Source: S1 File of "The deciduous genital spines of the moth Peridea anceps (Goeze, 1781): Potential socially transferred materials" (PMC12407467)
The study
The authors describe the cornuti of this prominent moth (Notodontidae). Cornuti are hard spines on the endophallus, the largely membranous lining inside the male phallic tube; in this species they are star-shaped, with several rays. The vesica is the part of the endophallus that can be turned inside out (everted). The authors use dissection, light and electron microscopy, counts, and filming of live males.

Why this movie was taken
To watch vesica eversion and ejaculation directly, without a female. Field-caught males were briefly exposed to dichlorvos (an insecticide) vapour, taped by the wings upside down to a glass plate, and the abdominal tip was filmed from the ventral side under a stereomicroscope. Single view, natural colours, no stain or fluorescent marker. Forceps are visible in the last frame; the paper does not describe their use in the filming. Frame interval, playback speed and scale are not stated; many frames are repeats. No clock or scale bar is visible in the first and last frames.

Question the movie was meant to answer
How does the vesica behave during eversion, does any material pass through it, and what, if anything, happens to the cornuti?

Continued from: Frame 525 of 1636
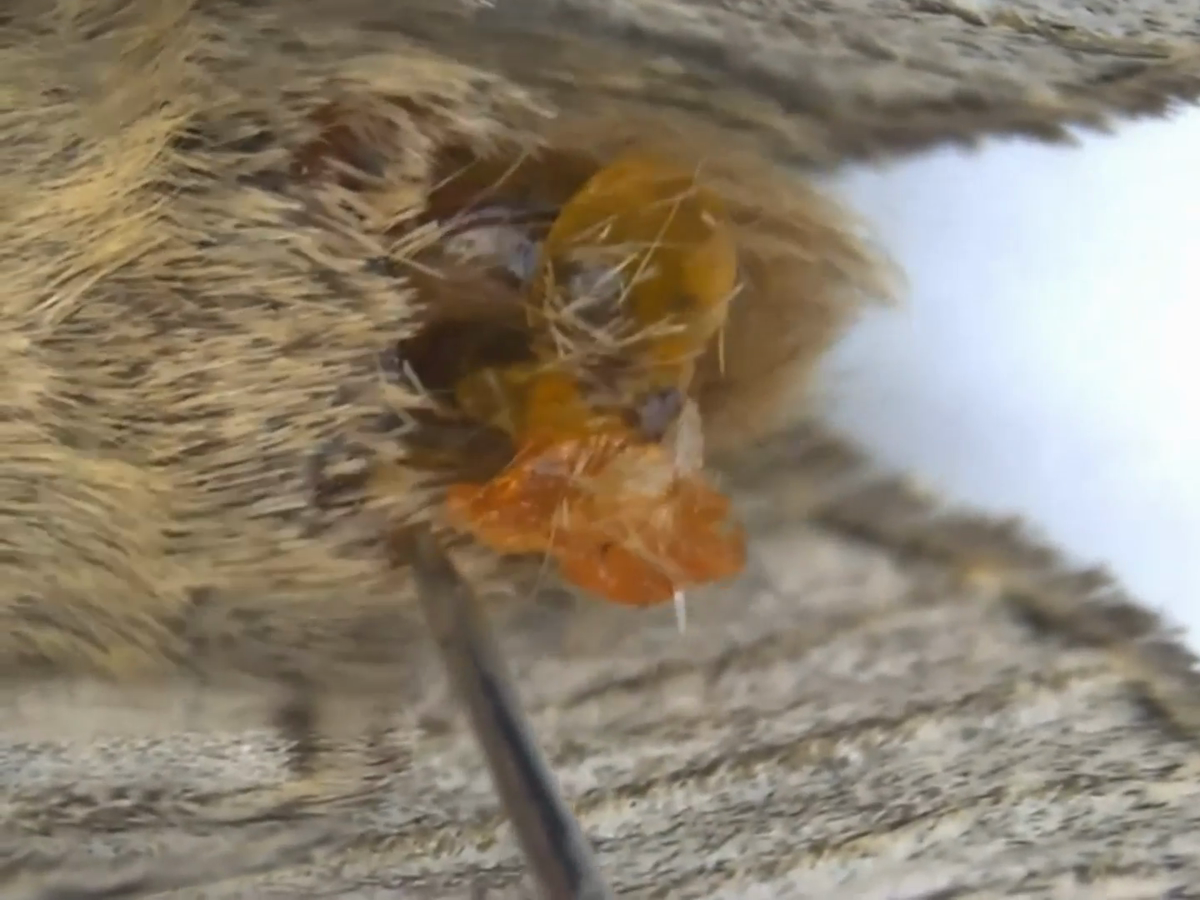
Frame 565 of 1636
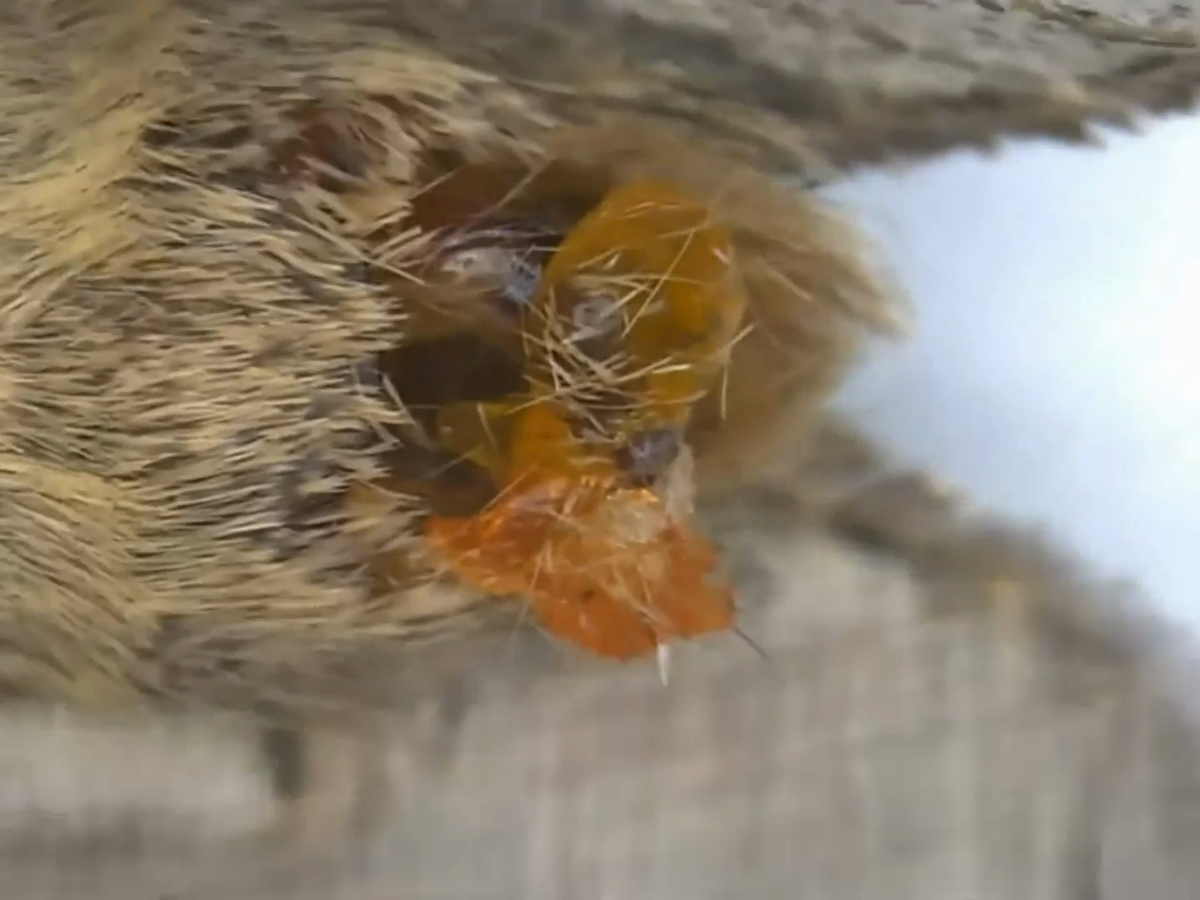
The male keeps the vesica inflated with nothing touching it: the instrument leaves the abdominal edge, brushes the outer edge of the spermatophore, passes beyond it and is gone by the end, yet the vesica neither collapses nor pulses. This strengthens the view that fluid inside holds it out, probably haemolymph kept under pressure, although active muscle tone cannot be told from fluid that is merely trapped.

The vesica and spermatophore settle slightly further toward the side from which the tip came, and the dark hollow beside the vesica looks a little wider. This continues the earlier slow lean and does not reverse it, so it cannot settle whether slow relaxation of soft tissue or the male's own muscles are responsible. Part of the spreading is probably a magnification change, so I would not call it further eversion.

The spermatophore stays joined to the vesica and keeps its lobes, with no visible new discharge. The sharper slivers on the vesica, and a fine dark one now at the mass's edge, are single and unbranched, so no cornutus is identifiable.

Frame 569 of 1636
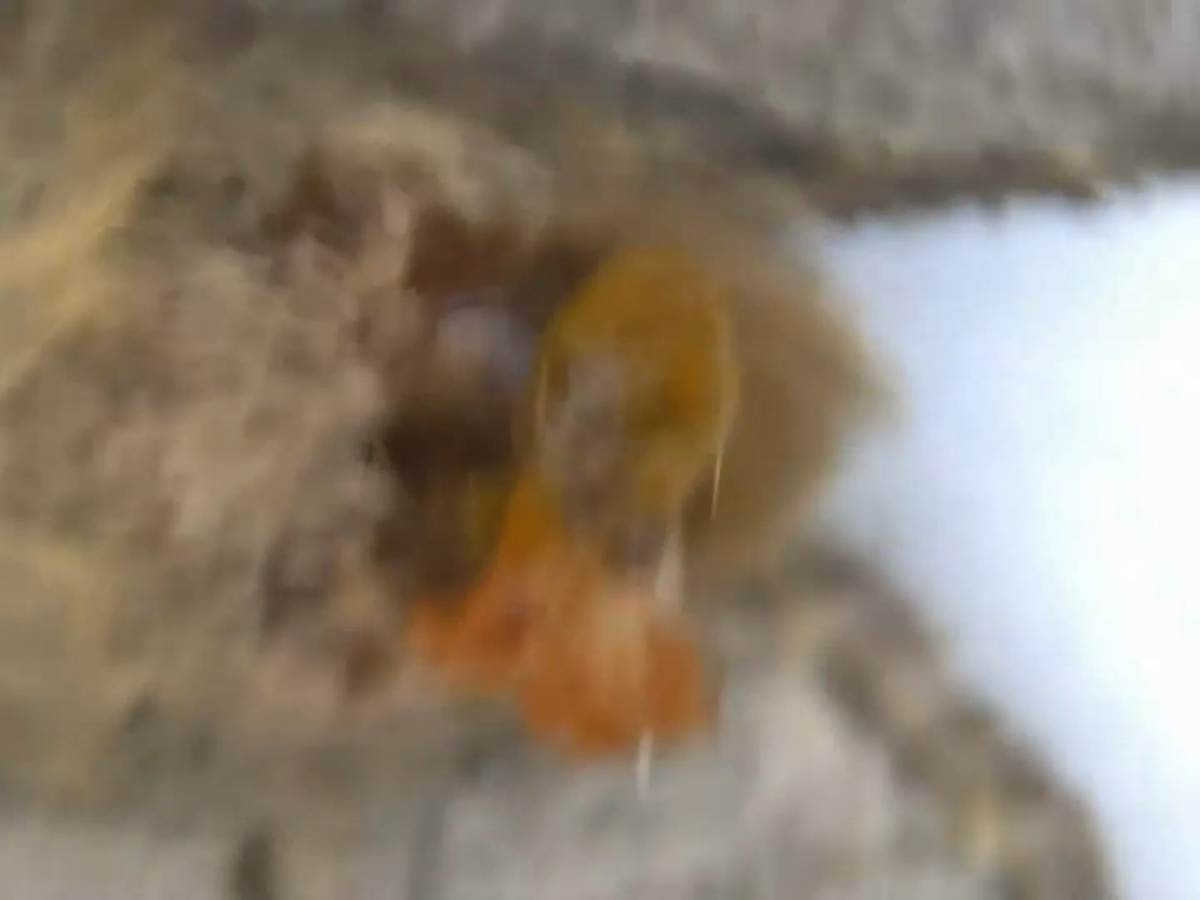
The male's wing and abdomen move abruptly here, but the genitalia show no eversion, withdrawal or new discharge. The vesica, spermatophore and abdomen all shift the same way, and the vesica keeps its breadth and rounded outline, so it rides along without being pumped. The wing margin beyond the spermatophore swings away much further than the genitalia do, so a simple shift of view cannot explain everything. A wing jerk from an overstimulated flight muscle is possible in a dichlorvos-treated moth, but repositioning of the specimen or plate is at least as likely, although no instrument is in view.

The spermatophore is carried along with its amber bridge and adhering pale strip, again as expected of set secretion anchored to the vesica. The slight lengthening from vesica to spermatophore runs in the direction of motion blur, so I would not read it as the attachment stretching. The same blur hides the slivers, so their loss and the fate of the cornuti cannot be judged.

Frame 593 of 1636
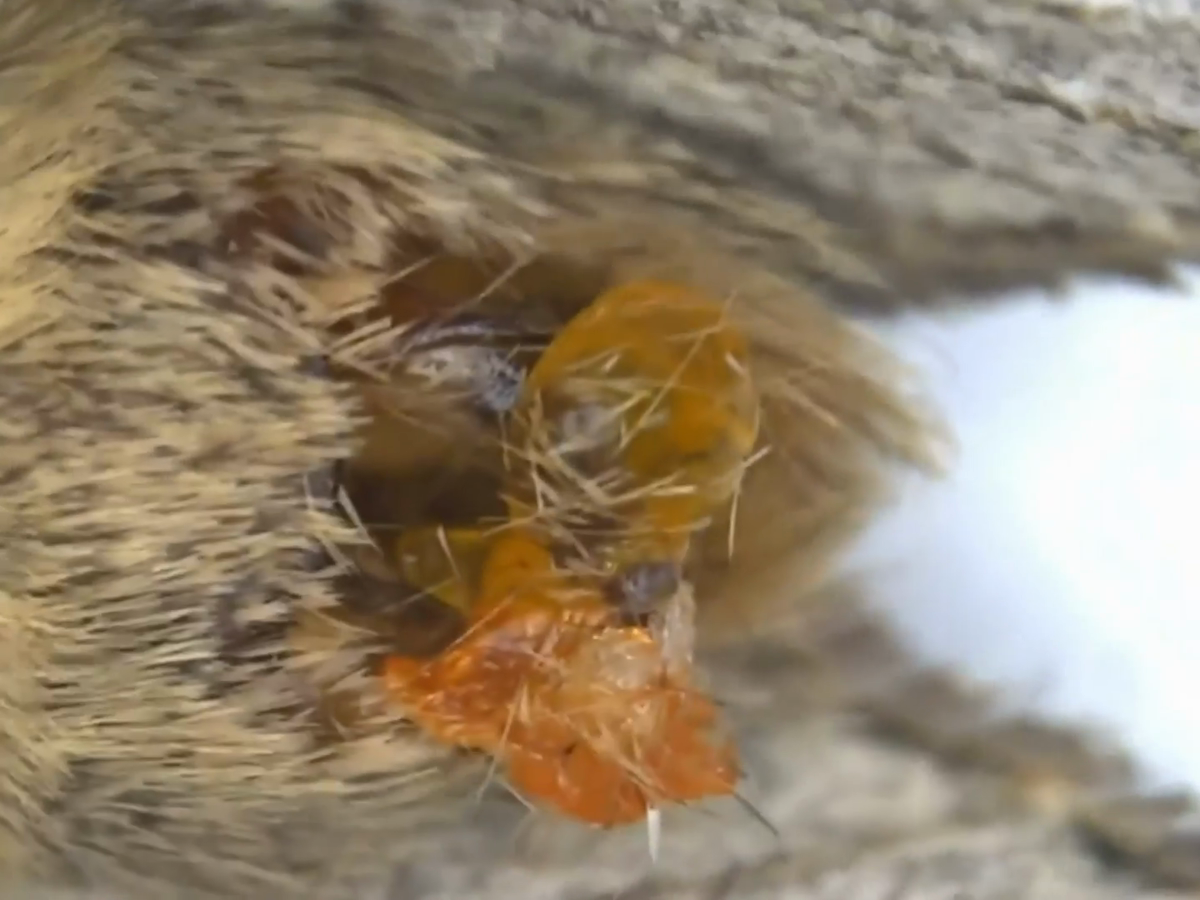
The male shows no eversion, withdrawal or discharge here; the genitalia return and settle after the earlier jerk. The vesica, spermatophore and scale tuft at the abdominal tip move together, quickly at first and then slowly, while the near wing margin swings back out beside the abdomen. A wing twitch remains possible, but repositioning and refocusing of the specimen probably explain most of it.

The vesica is still rounded and taut afterward, so the jolt did not collapse it, as expected if fluid inside holds it out. The spermatophore keeps its lobes, and amber tissue still joins it to the side of the vesica facing it, which supports firm anchorage, whether that tissue is secretion or part of the vesica. Its apparent slight enlargement accompanies that of the vesica, so it probably reflects magnification, not added secretion.

The slivers on the vesica are back, confirming that blur had hidden them. They are straight and unbranched, so cornutus release remains undemonstrated. A small dark body between vesica and spermatophore is also clearer, but its identity is uncertain.

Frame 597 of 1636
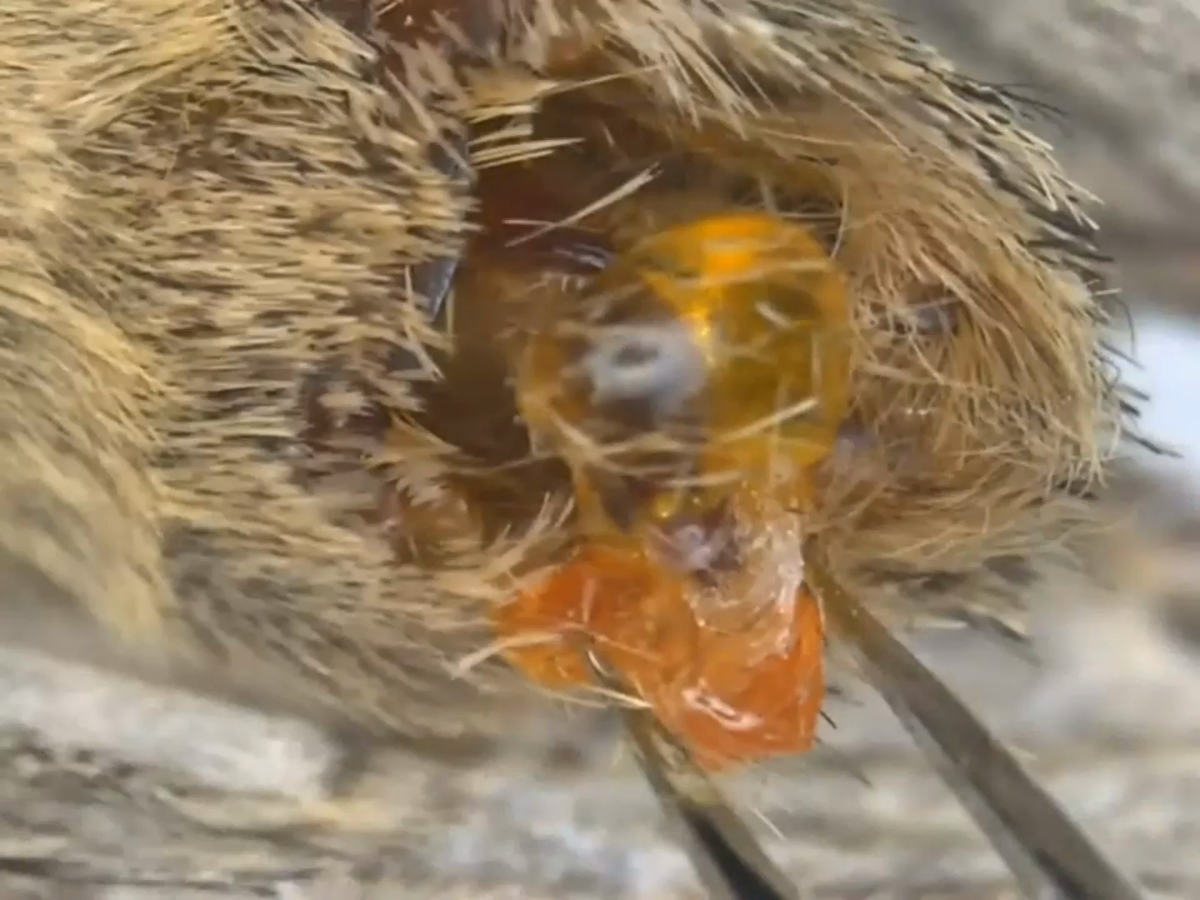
The male is now seen after what looks like a cut in the film: the abdomen's pose and the exposed view of the scale tuft change at once, so the steps between cannot be followed. The vesica is still everted and taut. It looks rounder and broader relative to the spermatophore, which could mean further inflation by haemolymph, but a new viewing angle and focus explain it at least as well.

The spermatophore now sits between two instrument tips, probably forceps closing on it. Its outline is more compact and folded, fitting a soft but cohesive gel being squeezed or turned, not fresh discharge. A pale, translucent sheet links it to the near side of the vesica beside the small dark body, so it probably remains anchored. The earlier amber bridge is no longer distinct, perhaps hidden by the turn.

A blurred pale ring with a dark centre lies where a pale patch has ridden on the vesica in the earlier sharp views, so it is probably a structure of the vesica and not a passing reflection. Whether it is an opening, a fold or a group of cornuti cannot be told at this focus.

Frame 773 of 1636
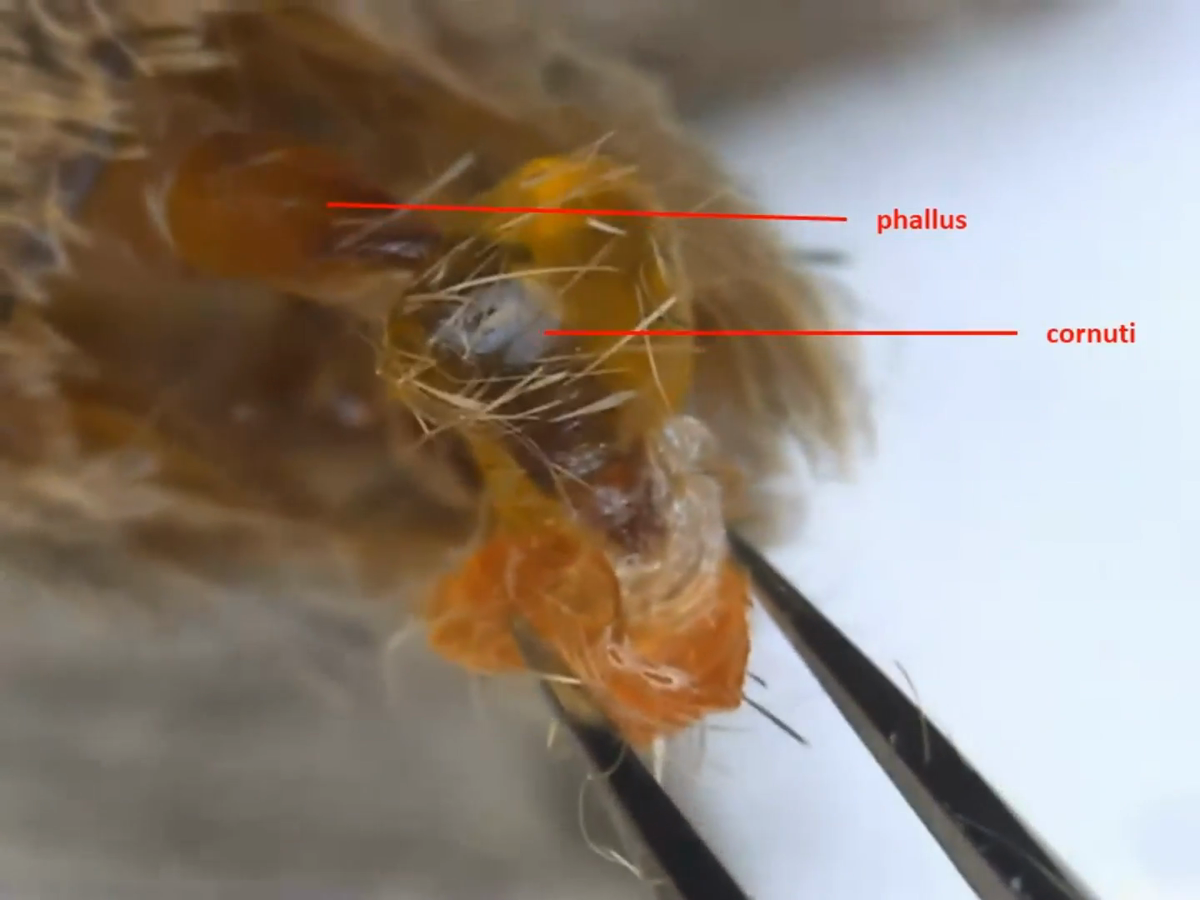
The male now shows how the parts connect: the authors' labels identify the amber cylinder with a dark end as the phallus, with the inflated vesica lying at that end, as expected if the vesica has everted from it. They also label the pale, dark-flecked patch on the vesica as cornuti, which identifies the patch that has ridden on it all along. A cluster there fits eversion bringing the spines from the lumen to the outer surface, though they could also be seen through the translucent wall. Individual rays are not resolved, so whether the cornuti are still attached or loose remains open.

The patch stays with the vesica as the view changes sharply and the phallus comes into sight. The forceps still hold the spermatophore, and more of the dark tissue and pale, folded sheet between it and the vesica is exposed, without parting. Gentle traction on a tough, compliant connection probably explains this, although the new angle contributes. No fresh discharge is visible.

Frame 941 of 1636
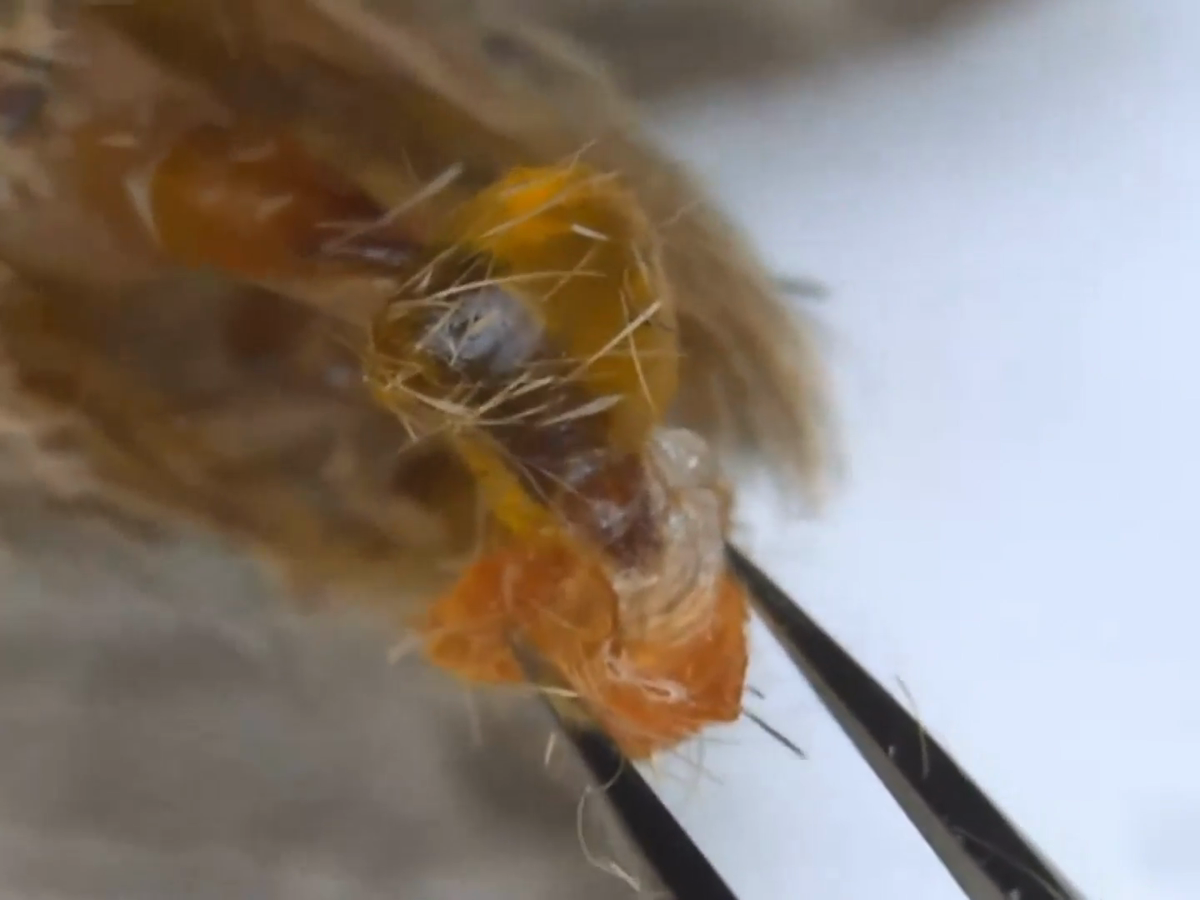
The male neither everts the vesica further nor withdraws it, and nothing new is discharged. The vesica stays rounded and attached at the dark end of the phallus, and the two move together, as expected if the vesica is the everted lining of that tube. Trapped or pressurised haemolymph would both keep it this full.

The forceps still grip the spermatophore, which keeps its folds and barely moves. The abdominal tip and its scale tuft shift slightly away from it, and the vesica moves less, so a little more of the yellow strand and a dark hollow beside it are exposed. A compliant tether between a held mass and a moving body would behave this way. The shift is slow and slight, so handling or a change of tilt is likelier than a muscular stroke. The strand, dark tissue and pale folded sheet all hold, so the spermatophore remains anchored.

The cornuti patch rides with the vesica without visibly spreading or shrinking, so no cornutus is seen coming off here.

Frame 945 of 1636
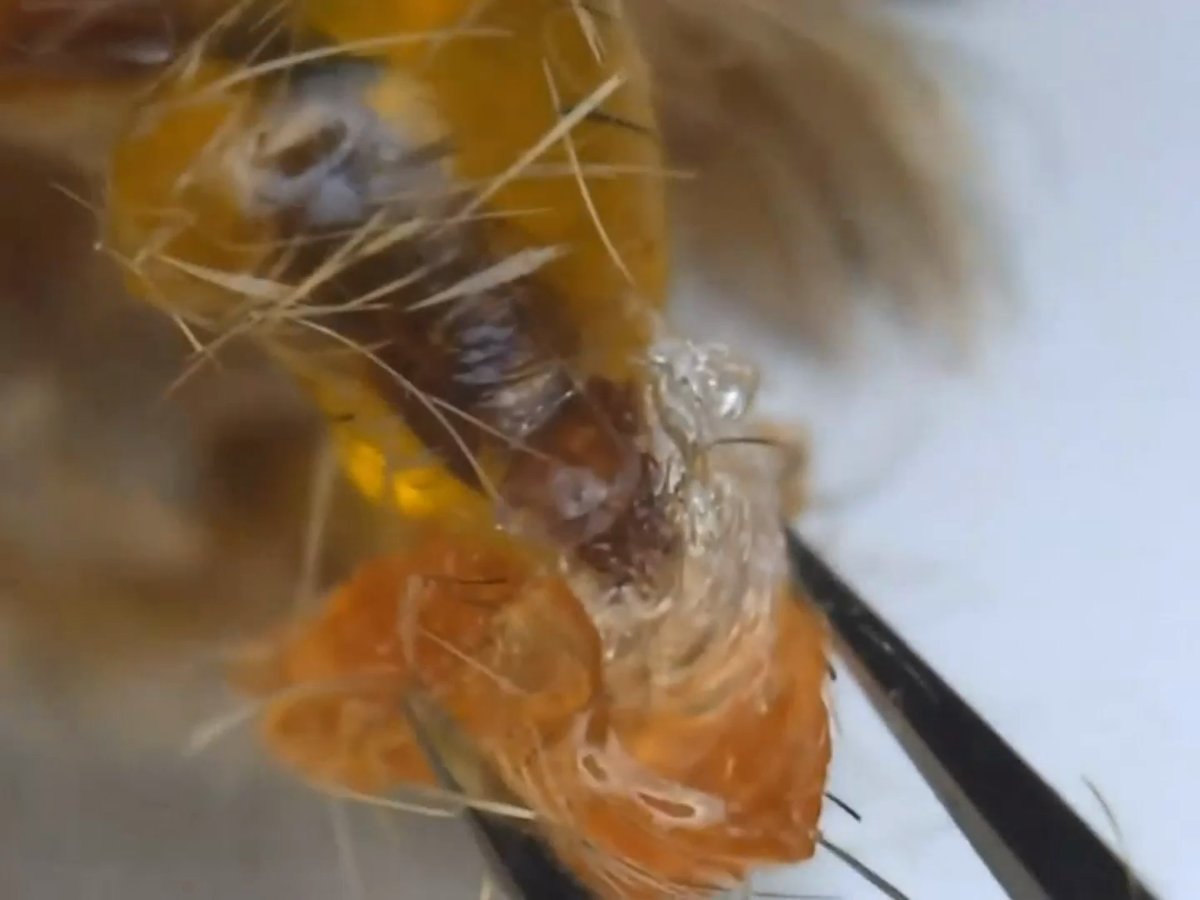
The male does not move his genitalia here. The vesica, spermatophore and forceps all enlarge together in one step and then stay still, so the change is magnification and not inflation or growth.

The closer view shows how the ejaculate is probably held. A dark, cross-ridged column runs from beside the cornuti patch, along or inside the translucent vesica, to a pale sheet whose fine folds fan into the spermatophore. The ridges suggest pleated membrane or cuticle, possibly around the path to the ejaculatory opening, and the sheet may be secretion drawn out as it set. The passage itself remains unseen.

The spermatophore is attached on the side of the vesica away from the phallus, so it is more likely held near the vesica's distal end, where secretion would be expected to leave, than at its base.

Fine dark points where column and sheet meet could be spines, folds or scale fragments. No rays are resolved there or in the cornuti patch, so shedding remains undemonstrated.

